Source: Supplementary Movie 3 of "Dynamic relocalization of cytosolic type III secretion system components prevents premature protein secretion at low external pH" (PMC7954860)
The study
The authors change the pH outside live Yersinia enterocolitica, a gut pathogen, and study the injectisome, the needle-bearing machine that injects proteins into host cells. They use fluorescence microscopy, single-particle tracking and secretion assays.

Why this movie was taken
It follows one injectisome component through repeated pH changes. The bacteria express EGFP-SctK (shown in grey). SctK is a soluble component on the cytosolic side of the injectisome; it can be bound there, at the inner membrane, or diffuse freely in the cytosol. EGFP fluorescence itself also depends on pH. Bacteria are attached to a glass cover slip in a flow cell, and the buffer is toggled between pH 7 and pH 4 every 5 min. The label at top left gives the pH. Single panel; the paper's flow-cell imaging is TIRF. The printed clock runs from 00:00 to 29:00, read as min:s, so 59 frames are about 30 s apart, although the description says one image every 10 s. Complete buffer exchange takes about 39 s. Scale bar 2 µm.

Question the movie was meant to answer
How do the distribution and brightness of EGFP-SctK in the cells behave over repeated changes of external pH?

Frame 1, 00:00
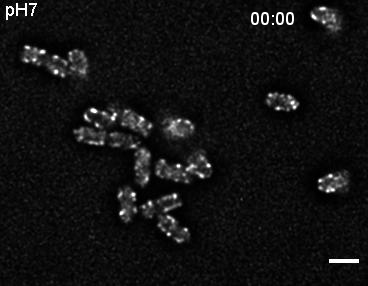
These Yersinia cells are at neutral pH with much of their EGFP-SctK docked at injectisomes. Nearly every bacterium carries several bright foci, mostly along its envelope, over a weaker signal from the cell body that probably includes free cytosolic SctK as well as out-of-focus foci.

Each injectisome spans both membranes, with a needle outside and a ring of cytosolic pods beneath the inner membrane. From other work, SctK joins the inner-membrane ring protein SctD to SctQ, which connects through SctL to the ATPase SctN. Together these proteins form the sorting platform that receives effectors and passes them to the export gate. The platform is mobile, with subunits exchanging between the machine and a cytosolic pool.

A gut pathogen passes through the acidic stomach, where injecting effectors would probably be wasted. The pH 7/4 toggling asks whether outside acid changes SctK docking, and whether any change reverses. Acid readily reaches the periplasm through outer-membrane porins, whereas the cytosol is actively buffered. Because EGFP itself dims in acid, general dimming could simply mean that the cytosol has acidified. Loss of foci with a retained or rising diffuse signal would instead point to SctK release. This frame is the docked baseline, and it cannot show exchange.

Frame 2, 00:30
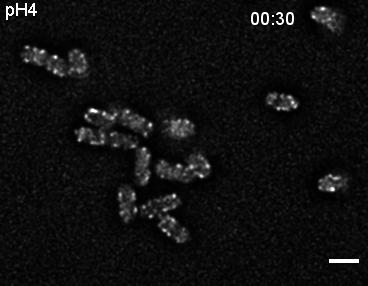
Most SctK is still docked as the acid begins to arrive. Nearly every bacterium keeps foci along its envelope, in nearly the same arrangement as at neutral pH, although many are weaker, and a few that stood out have faded into the cell body, most clearly in the rounded cell and in one of the upright rods.

The whole cell dims, by about a fifth on average, and foci and cell bodies lose signal in roughly equal proportion, so most cells keep their contrast. That pattern fits partial EGFP quenching as the cytosol starts to acidify, perhaps with some bleaching. It does not by itself show release, which should weaken foci more than the cell body.

Buffer exchange takes about 39 s, so the cells have probably not yet met full pH 4, whatever the label says. Protons that have entered the periplasm through porins may already be loosening SctK from machines in the few cells whose foci fade most, but this is a guess. With only two time points, small focus shifts or the ordinary mobility of injectisomes could also alter individual foci. Widespread loss of foci has not happened yet.

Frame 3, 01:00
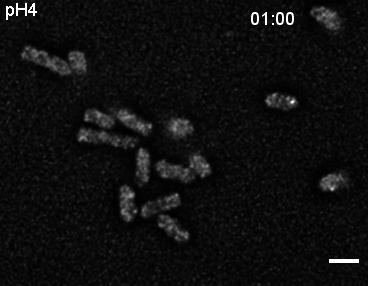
SctK has now left most injectisomes and spread through the cytosol. Within 30 s, as the buffer exchange should be finishing, nearly every bacterium in the central group loses its sharp envelope foci. The cell bodies stay lit, and rods that had a dim interior inside a spotted rim are now filled more evenly. The brightest parts of the cells lose nearly a third of their signal while the dimmer interior hardly changes. Quenching of EGFP by an acidified cytosol would dim foci and interior together, so this pattern favours release. Some dimming is still superimposed, and the still-defined cell outlines make defocus an unlikely main cause.

The speed fits unbinding and diffusion rather than degradation. Acid in the periplasm probably alters a membrane-spanning part of the machine so that its cytosolic side no longer holds SctK. The SctD ring is the best candidate: other work reports that SctD itself partly unbinds from Yersinia injectisomes at low external pH (PMC12603124). SctD is not labelled here, so that link is inferred.

Release is incomplete: the two isolated cells on the right keep a few bright foci, perhaps because they respond later.

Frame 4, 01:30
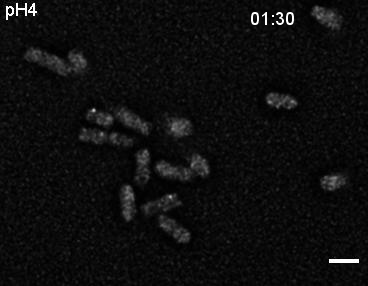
SctK release is now close to complete, and it has reached the cells that lagged. The two isolated bacteria on the right, which still held bright foci 30 s ago, now show a mostly diffuse, mottled signal like the rest. This supports the earlier idea that they were responding late rather than resisting acid.

A few compact foci remain or have reappeared, one near the pole of a short upper rod and another toward one end of a lower rod. They could be machines that still hold SctK or have briefly rebound it, or injectisomes that drifted into the illuminated layer; single spots at this interval cannot decide.

The cells also dim by about another quarter, continuing a decline that began as the acid arrived. With most foci already gone, this loss is probably acidification of the cytosol quenching EGFP, with some bleaching or spread of SctK beyond the membrane-near TIRF layer possible. The cells nevertheless stay clearly lit at about half their starting signal, so much of the SctK pool evidently persists in a cytosol well above pH 4.

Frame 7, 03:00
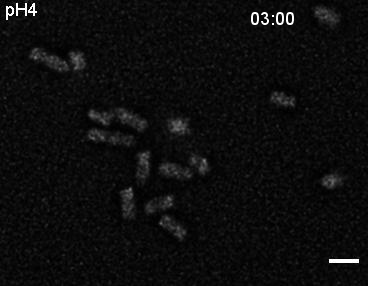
The bacteria hold SctK in the released state while the acid lasts. The two compact foci left at 01:30 are gone within 30 s, and no stable set of envelope foci rebuilds in any cell. The remaining mottling mostly shifts from frame to frame, as expected for a dim, noisy signal. One short cell in the central group keeps slightly brighter patches along one side, too weak to call docked machines. If SctK still rebinds at pH 4, it probably does so too rarely or briefly to fill a machine.

The cells go on dimming after the foci have gone, mostly by 02:00, and then level off at about a third of their starting signal by 02:30 to 03:00. The dimming began with the first acid, so it overlaps SctK release and outlasts it rather than following it. Two processes still fit best: SctK unbinding, which is finished early, and EGFP quenching, which ends when the acidifying cytosol settles at a new pH. The levelling off argues against steady bleaching as the main cause, although some bleaching or loss of SctK cannot be excluded. A return to pH 7 should help to separate them, since only quenching should reverse.

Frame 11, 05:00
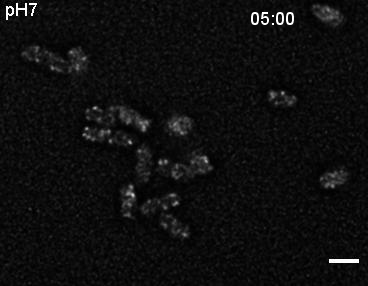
SctK is docking again as neutral buffer returns, so the acid-induced release is reversible. The cells stay diffuse to the end of the acid phase and are still diffuse in the first pH 7 image, at 04:30, when buffer exchange is probably incomplete. By 05:00 most rods have regained discrete foci along the envelope. Across the cells, the signal between foci falls by about a fifth while the brightest spots gain. Unquenching of EGFP would brighten both, so this opposite change points to SctK moving from the cytosol back onto machines. The cell-wide signal also starts to rise, which probably does report unquenching as cytosolic pH recovers.

Foci return within about 30 s, too fast for new synthesis and EGFP maturation to be the main source. The released SctK probably remained intact. Whether it returns to the same docking sites is unclear. SctD, its membrane anchor, is reported to come partly off the injectisome in acid and to return (PMC12603124), so rings may have to re-form before SctK can bind.

Recovery is uneven: one upright rod, the rounded cell and the isolated cell at the upper right show only weak foci. Whether the re-docked machines can secrete is not visible here.

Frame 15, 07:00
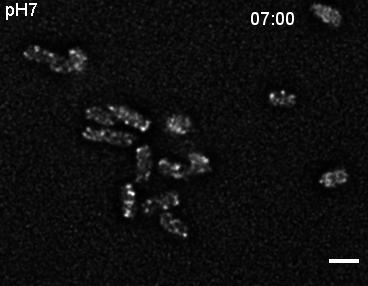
The bacteria brighten as a whole while keeping SctK on their injectisomes, so most of the gain after the first burst of re-docking is probably EGFP recovering from acid. From 05:00 to 06:00 the mean cell signal rises by more than a quarter, and foci and the spaces between them brighten in similar proportion. This fits unquenching as cytosolic pH returns to normal. After 06:00 the cell-wide signal levels off, at a little over half its value before the acid.

Some further docking remains likely, because foci become slightly more compact and stand out a little more from the cell body by 06:30. The lower upright rod gains several strong foci, the upper rod of the central group acquires a focus at one end by 06:00 that persists, and the other upright rod, which lagged at 05:00, now carries clear spots. Such late gains could mean that machines fill their remaining SctK sites gradually, but sharper focus would look similar.

Recovery still differs between cells: the rounded bacterium has brighter patches along only one side, and the upper-right cell stays largely mottled. Individual spots also shift between images, from injectisome movement, subunit exchange or noise.

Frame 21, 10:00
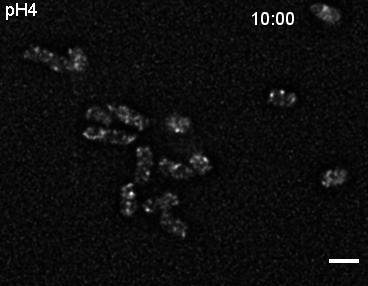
The bacteria hold SctK on their injectisomes through the rest of the neutral phase, then dim as acid returns, with little release yet. From 07:00 to 09:00 individual foci flicker, but their arrangement in each cell persists and there is no consistent further gain, so reloading has probably reached a balance between binding and unbinding. The foci at the facing end of the upper central rod and at the far end of the rod below it persist to 09:00. By 09:30 the first has largely gone and the second has weakened, and by 10:00 the two spots in the upper upright rod have faded too.

These losses may be the first machines letting go. Across the cells, however, foci and cell bodies dim together, by about a fifth by 10:00, and focus contrast hardly changes. Quenching of EGFP by a re-acidifying cytosol explains that better than unbinding.

Whether machines rebuilt after one acid exposure are still acid-sensitive is therefore not yet settled. The lower upright rod and the isolated cell nearest the upper right keep clear foci. Signal fell only slightly during the neutral plateau, so bleaching alone is too slow to cause this drop.

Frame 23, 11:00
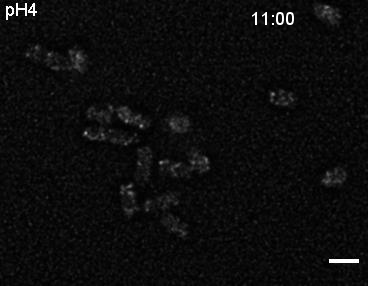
The bacteria lose about half of their neutral-phase signal before SctK release becomes clear, and release is only now starting to spread. At 10:30 foci and cell bodies are still dimming in step, as cytosolic acidification quenching EGFP would produce. By 11:00 foci begin to stand out less from the cell body in many cells. The rounded bacterium loses its strong focus by 10:30 and is evenly diffuse by 11:00, and the upper upright rod also becomes nearly uniform. The lower upright rod keeps two bright foci near one end until 10:30, then only weaker patches, while the isolated cells on the right lose part of their contrast. In these cells the foci give way to a diffuse body, which favours SctK unbinding over quenching alone.

A focus at the outer pole of the rod below the upper central one persists through all three images but weakens, probably a machine still holding some SctK. A spot at the facing end of the upper central rod stands out only at 11:00, so rebinding there is unproven.

The overlap makes this round weaker evidence for unbinding than the first, in which contrast fell within one 30 s step. Slower release, or slower arrival of acid in the periplasm, could explain the difference.

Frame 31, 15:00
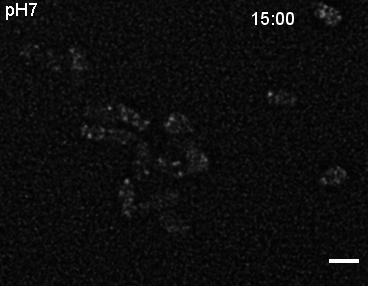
The bacteria complete a second cycle of SctK release and re-docking. Focus contrast keeps falling after 11:00 while the cell-wide signal hardly changes, so this later part of the round is clearer evidence of unbinding than the early dimming. The polar focus on the rod below the upper central one is still weakly present at 11:30 but lost by 12:30, and the lower upright rod keeps one bright spot at 11:30, so these machines were slow to release rather than acid-proof. Most rods are then evenly filled through 13:30; a bright spot at the inner end of the lower central rod shows only at 14:00.

At 14:30 the cells are still diffuse but about 30% dimmer. By 15:00 compact foci are back in many of them, including the rounded bacterium and the lower upright rod, while the mean cell signal stays the same. More foci at constant total signal point to SctK moving from the cytosol onto machines. The earlier dimming is not that movement, because it came before the foci and is strongest in cells that gain few, so a focus change or a brief pH effect is likelier.

Recovery is patchy: the lowest rods and the upper-left pair show few or weak foci, from slower reassembly or their position relative to the TIRF layer.

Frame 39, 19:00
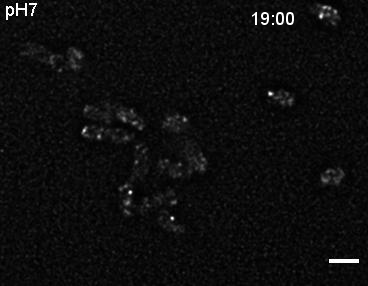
The bacteria hold SctK on their injectisomes through the second neutral phase while the whole cell recovers brightness. Foci already stood out fully from the cell bodies at 15:00. The mean signal then rises by about half, mostly by 16:30, with foci and bodies in proportion, so this gain is probably EGFP unquenching as the cytosol recovers more than further docking. The lower upright rod and the two upper central rods gain foci first. The lowest rods, which lagged at 15:00, become clearly visible by 16:30 and carry some distinct foci by 18:30 to 19:00, so their machines were late rather than lost. The upper-left pair brightens too but stays largely mottled.

The outer pole of the lower central rod, where a focus was late to release, is again strongly occupied, and in most cells the foci partly repeat their arrangement before this acid exposure. That fits some docking sites surviving or re-forming in place, though a neighbouring machine could lie there.

Exchange or machine movement probably continues: the rounded cell loses clear foci, then regains some. Two very bright spots stand out at 19:00. The one in the lower upright rod lies where a weaker focus stood at 18:30, so it is probably docked SctK; the one in the lowest rod is new.

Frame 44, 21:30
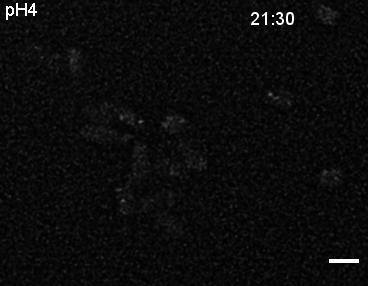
The bacteria dim and then release SctK for a third time, so machines rebuilt twice still respond to acid. The response starts late: most foci survive the first 30 s after 19:30, and several are still sharp at 20:00. From 20:30 to 21:00 the cells lose about half their signal, with foci and cell bodies fading together, as EGFP quenching by an acidifying cytosol would do. Only by 21:30 do foci fade more than the bodies, leaving most rods with a faint, mostly diffuse signal. That later loss of contrast is the evidence for unbinding in this round. Acid may have arrived more slowly than before, or the machines may have let go more slowly; the movie cannot separate these.

A few sites hold on longest. The isolated rod keeps its polar focus, now weak, and the facing end of the upper central rod carries a small spot from 20:30 to 21:30, probably a machine still holding some SctK. Release is therefore still incomplete.

Of the two very bright spots at 19:00, the one in the lower upright rod stays visible to 20:30, fitting docked SctK, whereas the one in the lowest rod vanishes by 19:30 and remains unexplained.

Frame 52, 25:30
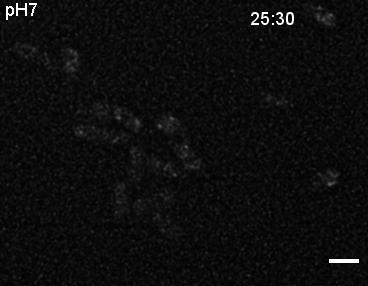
The bacteria finish a third SctK release and then start re-docking it, so SctK and something it can dock to remain available after three acid exposures. The last small foci, at the facing end of the upper central rod and at the pole of the isolated rod, are gone or barely visible by 22:00 to 23:00. This fits machines that let go slowly rather than resisting acid. Most rods then hold an even, diffuse signal to 24:00, without the further fading that progressive EGFP quenching or steady bleaching would give. The mean cell signal even rises slightly, perhaps from partial recovery of cytosolic pH or a small focus change.

At 25:00 the label reads pH 7, yet SctK is still mostly diffuse. By 25:30 compact foci return in the two upper central rods, the rounded cell and the short cell at the right edge of the group, including the outer pole of the lower central rod again. Re-docking thus appears about 30 s later than in earlier rounds. Release was late too, so slower buffer arrival is a likely shared cause, though slower machines remain possible. The upright rods, the lowest rods and the isolated rod still lag.

The docking sites need not have survived unchanged: SctD is reported to leave injectisomes partly in acid and to return (PMC12603124), and it is not labelled here.

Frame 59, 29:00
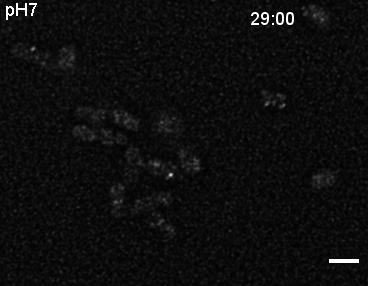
The bacteria redock SctK for a third time, so injectisomes can still bind it after three acid exposures. At 26:00 to 26:30 the upper central rod, the rounded cell and the short cell at the right edge of the group carry the clearest foci. By 27:00 the lower central rod and the lowest rods have sharpened, and the isolated rod that lagged shows several distinct foci from 28:00 to 29:00.

Over the same 30 s before 27:00, the rounded cell and upper central rod turn diffuse although the pH stays neutral. Such opposite, sudden changes fit a focus or tilt shift better than local release, so the lag I noted at 25:30 may be partly optical rather than slow reassembly.

One rod near the group's centre has a weak spot at 28:30 that is very bright at 29:00, probably docked SctK, perhaps clustered machines. The cells end at about a fifth of their starting signal. They hardly dim while foci sit at neutral pH, so steady bleaching alone is a poor explanation; incomplete recovery of cytosolic pH, loss of SctK or cells leaving the TIRF layer may add to it. The arrangement of foci no longer resembles that before this acid, which movement and the weak signal could cause. The movie supports repeated, reversible SctK release, but does not show whether reloaded machines secrete.

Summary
The injectisome carries a cytosolic sorting platform, and SctK links it to the inner-membrane ring. At 00:00 these Yersinia held much of their EGFP-SctK docked as envelope foci. As acid arrived, the cells first dimmed as a whole; SctK then left most machines by 01:00 and nearly all by 01:30, filling the cell bodies, and it stayed released until the end of the acid phase. After the return to neutral buffer, foci came back by 05:00, and the whole cell brightened to 06:00. From about 10:00 the cells dimmed again, with release clear from 11:00 to 13:30, and re-docked SctK by 15:00. They dimmed a third time from 20:30, with release clear from about 21:30 to 24:00, and re-docked it from 25:30. Acid probably enters the periplasm through porins and changes the SctD ring so that SctK lets go; other work reports that SctD itself partly unbinds at low external pH (PMC12603124). That step is inferred here, because SctD is unlabelled. Re-docking within about 30 s suggests reuse of existing SctK, on docking sites that survived or re-formed. Mean signal fell in steps across the acid exposures, to about a fifth by the end.

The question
The movie answers the distribution part clearly: SctK is in foci at pH 7 and mostly diffuse at pH 4, reversibly, over three cycles. Frames 00:00, 01:30, 05:00, 13:30, 15:00, 24:00 and 25:30 show this, with labels leading the visible response by up to a minute or more. The first release is the best evidence, because by 01:00 foci vanished while cell interiors kept their signal. Brightness is answered partly. Cell-wide signal falls to about a third in the first acid phase and by about half in the next two, and recovers only partly, to roughly 55%, 28% and 20% of the start in successive neutral phases. The reversible part is probably EGFP quenching in an acidified cytosol. The lasting part is not explained: signal hardly falls during neutral plateaus, so steady bleaching alone is unlikely, and incomplete pH recovery, SctK loss, focus drift and movement out of the TIRF layer are not separated. Secretion is not shown.

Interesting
Cells dim before SctK visibly lets go in the second and third rounds: at 10:30 and 21:00 foci and bodies have faded in step, and contrast falls only afterwards. The cytosol may acidify before the docking sites release, so cytosolic pH could contribute to release rather than periplasmic pH alone. Confidence is moderate, since buffer arrival at each cell is unknown. A pH-insensitive tag on SctK with separate cytosolic and periplasmic pH sensors could test it.

Foci partly repeat their arrangement across the second acid phase (09:00 against 16:30), and the outer pole of the lower central rod, late to release at 11:30, is occupied again at 19:00. No such memory is detectable across the first or third exposure. Some injectisomes may survive in place while others re-form elsewhere. Confidence is low to moderate, because cells shift and tilt in the flow. Co-labelling SctD and the outer-membrane ring to follow single machines would help.

The lasting loss of signal comes mainly with the acid exposures, not during the neutral plateaus (06:00 to 09:00, 16:30 to 19:30). Acid may leave the cytosol slow to recover or remove some EGFP-SctK. Confidence is low, as cells also drift and bleaching can be masked by pH recovery. A neutral-only control at the same light dose, and an immunoblot of SctK after cycling, could decide.

